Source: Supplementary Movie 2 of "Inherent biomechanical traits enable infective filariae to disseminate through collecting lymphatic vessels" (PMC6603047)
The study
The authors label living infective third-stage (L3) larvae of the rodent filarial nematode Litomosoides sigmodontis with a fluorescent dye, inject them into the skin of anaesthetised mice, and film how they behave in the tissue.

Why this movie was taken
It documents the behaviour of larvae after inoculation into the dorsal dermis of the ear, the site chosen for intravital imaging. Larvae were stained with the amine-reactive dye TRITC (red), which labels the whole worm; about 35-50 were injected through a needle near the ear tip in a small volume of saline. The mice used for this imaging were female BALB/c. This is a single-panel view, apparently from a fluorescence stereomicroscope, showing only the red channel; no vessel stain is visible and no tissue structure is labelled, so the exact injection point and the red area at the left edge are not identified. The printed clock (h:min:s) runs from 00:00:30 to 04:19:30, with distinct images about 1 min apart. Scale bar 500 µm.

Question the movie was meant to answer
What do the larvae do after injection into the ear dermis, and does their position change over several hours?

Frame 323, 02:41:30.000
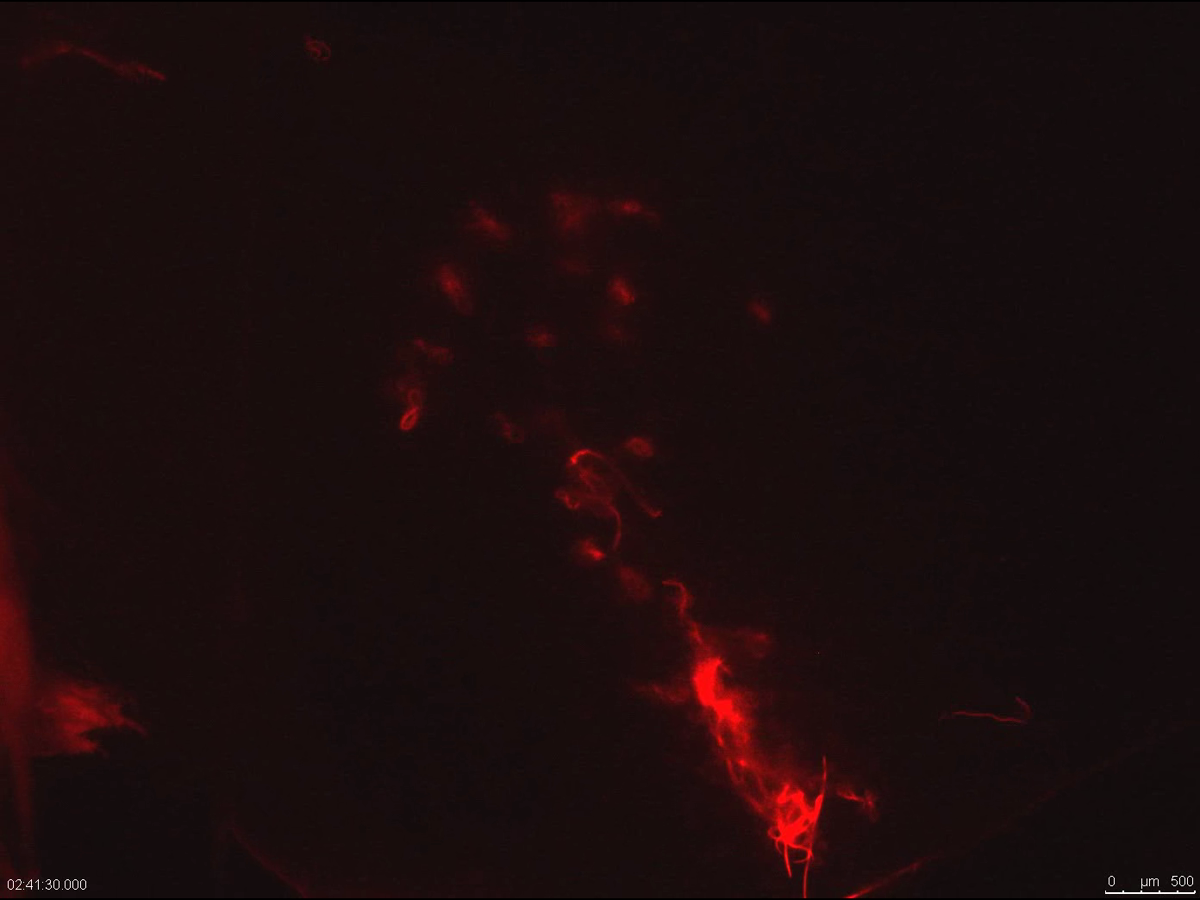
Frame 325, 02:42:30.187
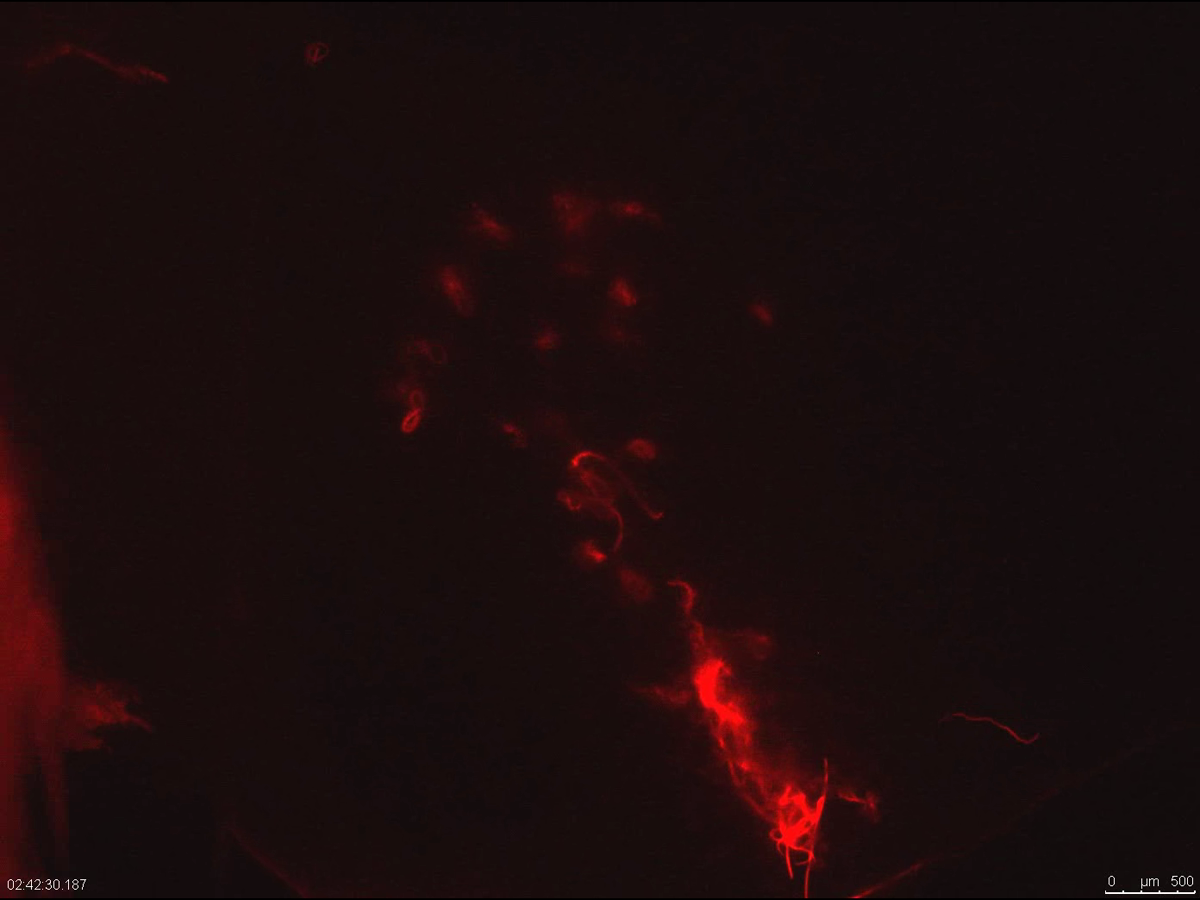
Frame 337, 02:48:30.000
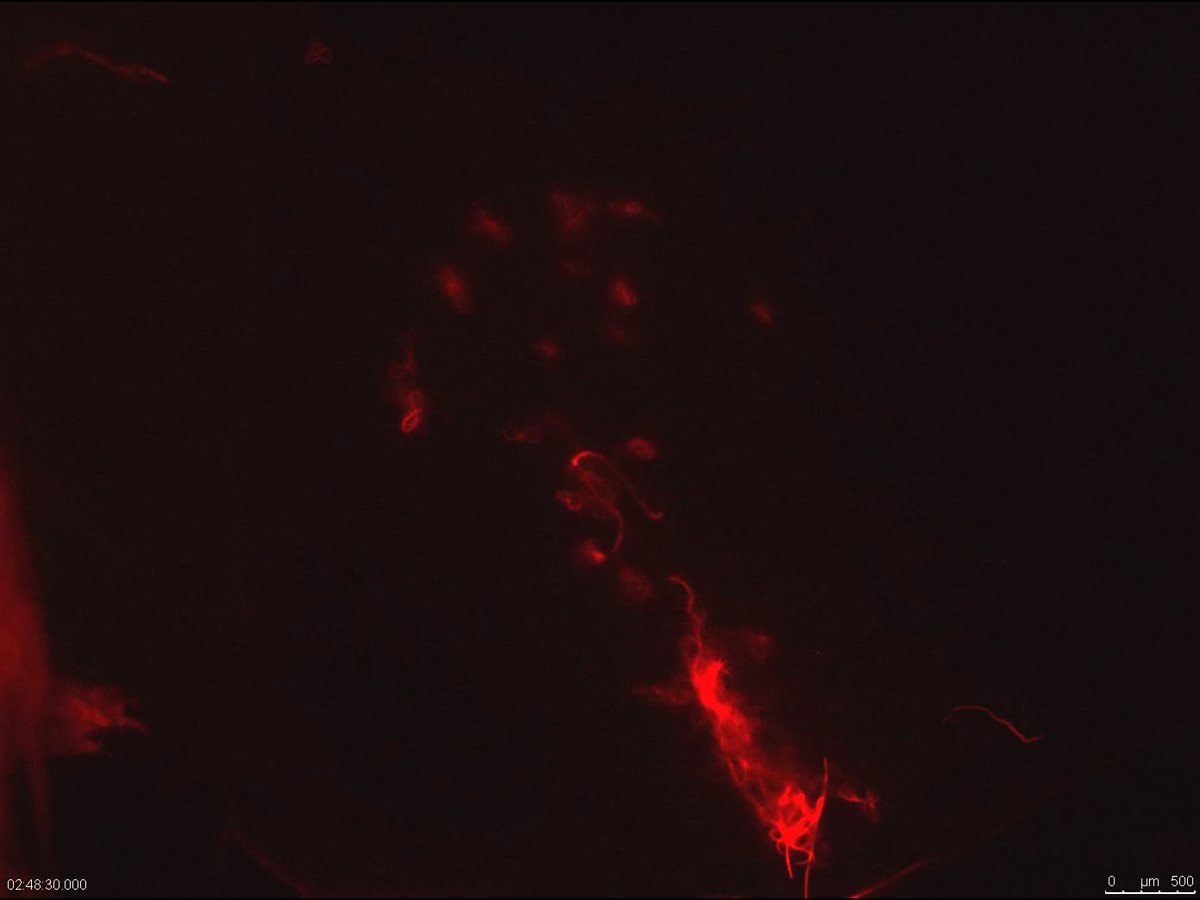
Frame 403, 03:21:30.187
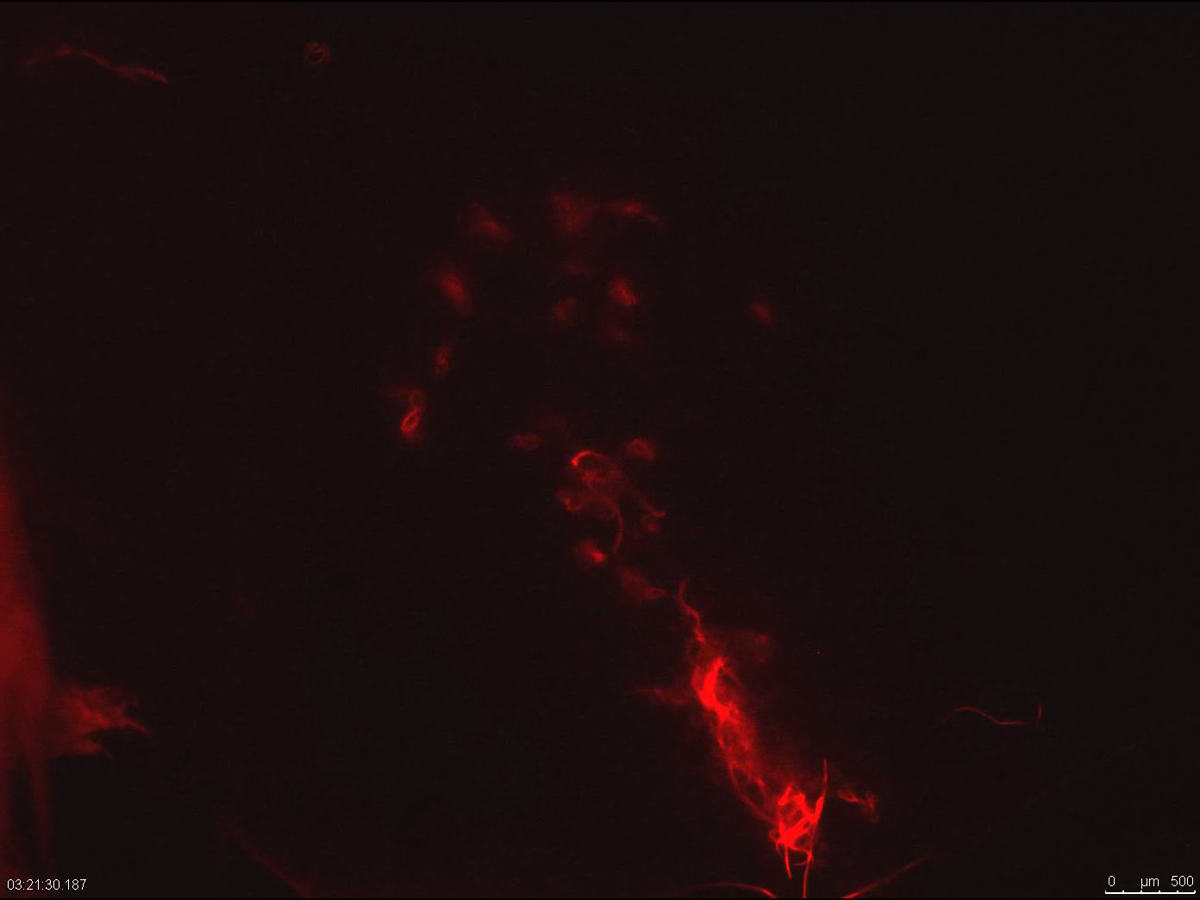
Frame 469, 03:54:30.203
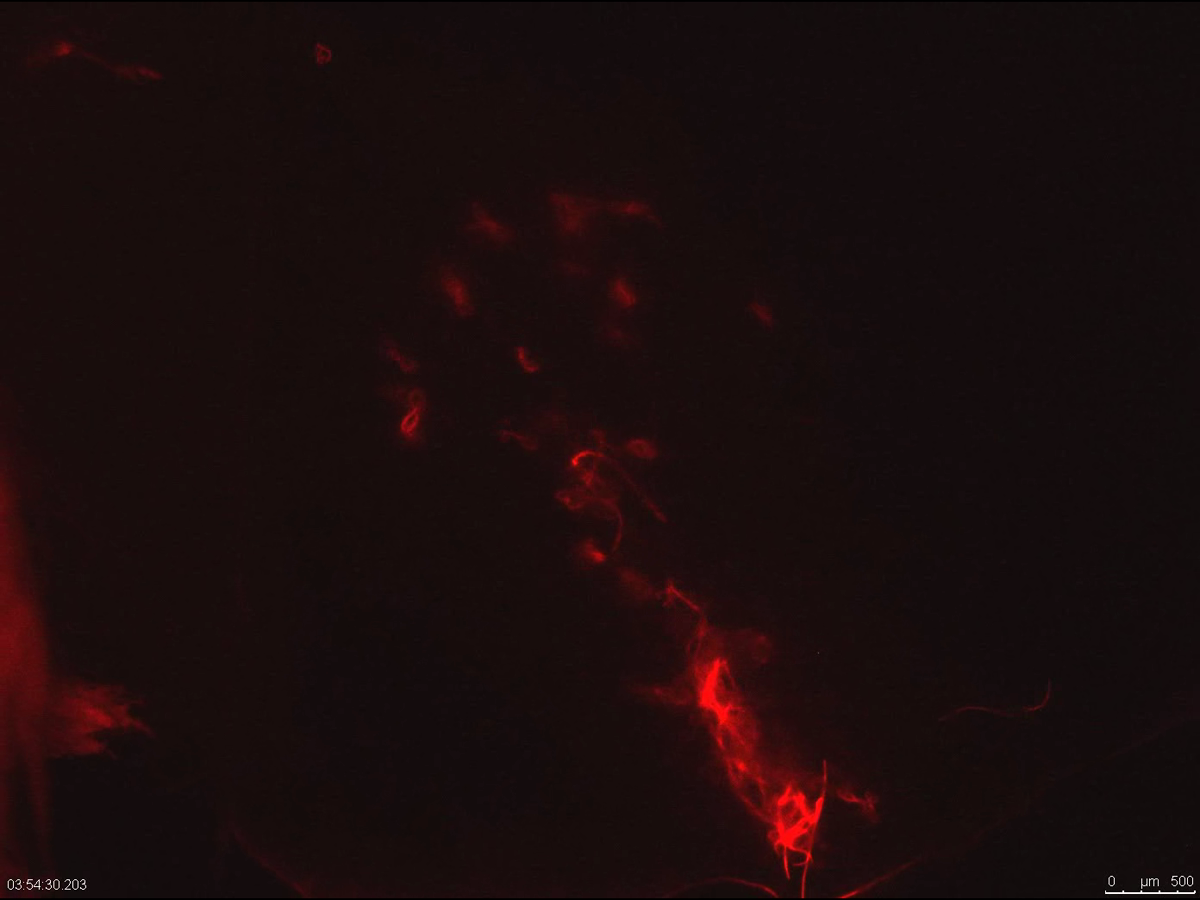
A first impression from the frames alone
First departure from the deposit comes only after almost three hours, and a second worm then uses the same route. Seen in the frames: worms at the exit reached out and withdrew for more than two and a half hours without leaving. From about frames 347-349 a thin body lay clear of the deposit, threaded into the central pair and emerged beyond it by about frames 426-440, while another body kept protruding at the exit. A second thin body entered the gap from about frame 433. Inference: either the barrier changed (cleft widened, matrix loosened by repeated pushing or secreted proteases), or larvae follow a passage or cue left by an earlier one. Identity across the crossings is uncertain.

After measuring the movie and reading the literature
Trapped worms enter one gap late
In one mouse ear, worm larvae probed one end of their packed injection pocket for nearly three hours of filming before a thin larva got into the gap beyond it, and at least one more larva was later seen in the same gap; whether the gap was already open, was opened by the worms, or was marked by the first one is untested.

What cannot be settled comes first: this is one ear, one exit and one focal plane, with no tracer and no way to identify individual worms. The cause is therefore untested.

Larvae injected into the ear skin lie packed in a tapered pocket. At its inner tip, individuals reach out and withdraw: a vigorous bout in frames 28-48, then others until about frame 200. From about frame 150 one worm stays parked with its tip protruding. The exit is nearly still at 250-300 and active again afterwards.

At frame 347 a second tip appears beside the parked worm, and by 348-349 a thin body lies free near the central pair. The far gap is occupied in 7 of 266 frames before (80-345) and 78 of 174 after. Quiet control areas stayed at zero in the companion measure.

The first reader's account needs trimming. Many larvae were already beyond the pocket at frame 1, and the legend places imaging 2.5 h after inoculation, so this is not the first departure. The first body shuttled and reversed for about 20 minutes. Another entry, or the same animal returning, occurs at 389-404, before frame 433. A different worm approached the pair from the far side. At least two animals were present at once: frames 433-441 and 486-489 show one in the gap and one beyond the pair. That the one beyond came from the deposit is inferred.

Why late, and why the same way? The gap continues the pocket's axis, and bodies in it bend as though in loose space. The authors state that the ear's needle pocket does not close and that larvae in a void cannot gain purchase. A pre-existing outlet, rarely passed, is my preferred inference, at about even odds. Against it, the gap was nearly empty for 133 minutes and then busy, which fits a barrier giving way. Against that, the exit was quiet shortly before and no widening was seen. Chance timing is not excluded for two departures (p about 0.11) but is less comfortable for three (0.036). A cue from the first worm is unnecessary when only one outlet is active. A small image step at frame 324 leaves a disturbance possible.

The paper reports entrapment and partial escape as an injection artefact; the text passages, Figs 1-2, legends and review file I read give no departure times or shared exit. Movie 8's legend gives a departure at 40 minutes, so a long wait is not general. None of three other movies can test repetition. What is new is small: timing at one exit, in one ear.

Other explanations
1. Barrier changed (cleft widened by pushing, matrix loosened), about 25%. For: abrupt sustained occupancy change from 346; earlier reaches stopped near the same place. Against: exit quietest at 250-300, so no steady build-up; gap background fell 31 to 28, no visible widening, a weak test as a gap without dye would not brighten. Proteases untested.
2. Cue or tunnel left by the first larva, about 8%. For: at least two bodies in one gap. Against: only one outlet seen active at this end, so sharing needs no cue. No test possible here.
3. External trigger (2 px step at frame 324, anaesthetic switch after 2 h, fluid top-up, edema settling), about 10%. For: step is 11 min before the crossing; exit activity rises from about 300. Against: lone worm, far-inside zone and deposit show no matching rise.
4. Depth illusion, or the body beyond the pair came from farther inside, about 7%. For: another worm did approach the pair from that side. Against: the second tip appears beside the protruder at 347, after a long empty period. Not excluded without 3D.

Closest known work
Nearest: PMC6603047 (source, passages opened): same movie, entrapment and partial escape; left as new is only the timing at this one exit and two bodies in one gap. PMC6978462 (opened, passages; same worm and ear site): about half of larvae remained at the site 3 h after injection; no departure timing in passages read. PMC12350745 (opened, passages): Strongyloides larvae push, puncture, sometimes abort before entering skin; entry from outside. PMC10940270 (opened, passages): soil insect-parasitic nematodes aggregate; it cites Erdogan et al. 2021 'Nematodes Follow a Leader' on trail following, which I did not find or open. PMC10676818 abstract only. No hit in checks described filarial larvae leaving a skin pocket successively by one route; a limited search.

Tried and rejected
Gap occupancy against a global median was swamped by drift and the parked worm; replaced by rolling-median measures, of which a check is cleaner. First registration script failed. Looked for a global rise in worm activity as trigger: not seen. Looked for gap brightening: not seen. Automatic worm tracking not attempted, as larvae reshape completely in 30 s.

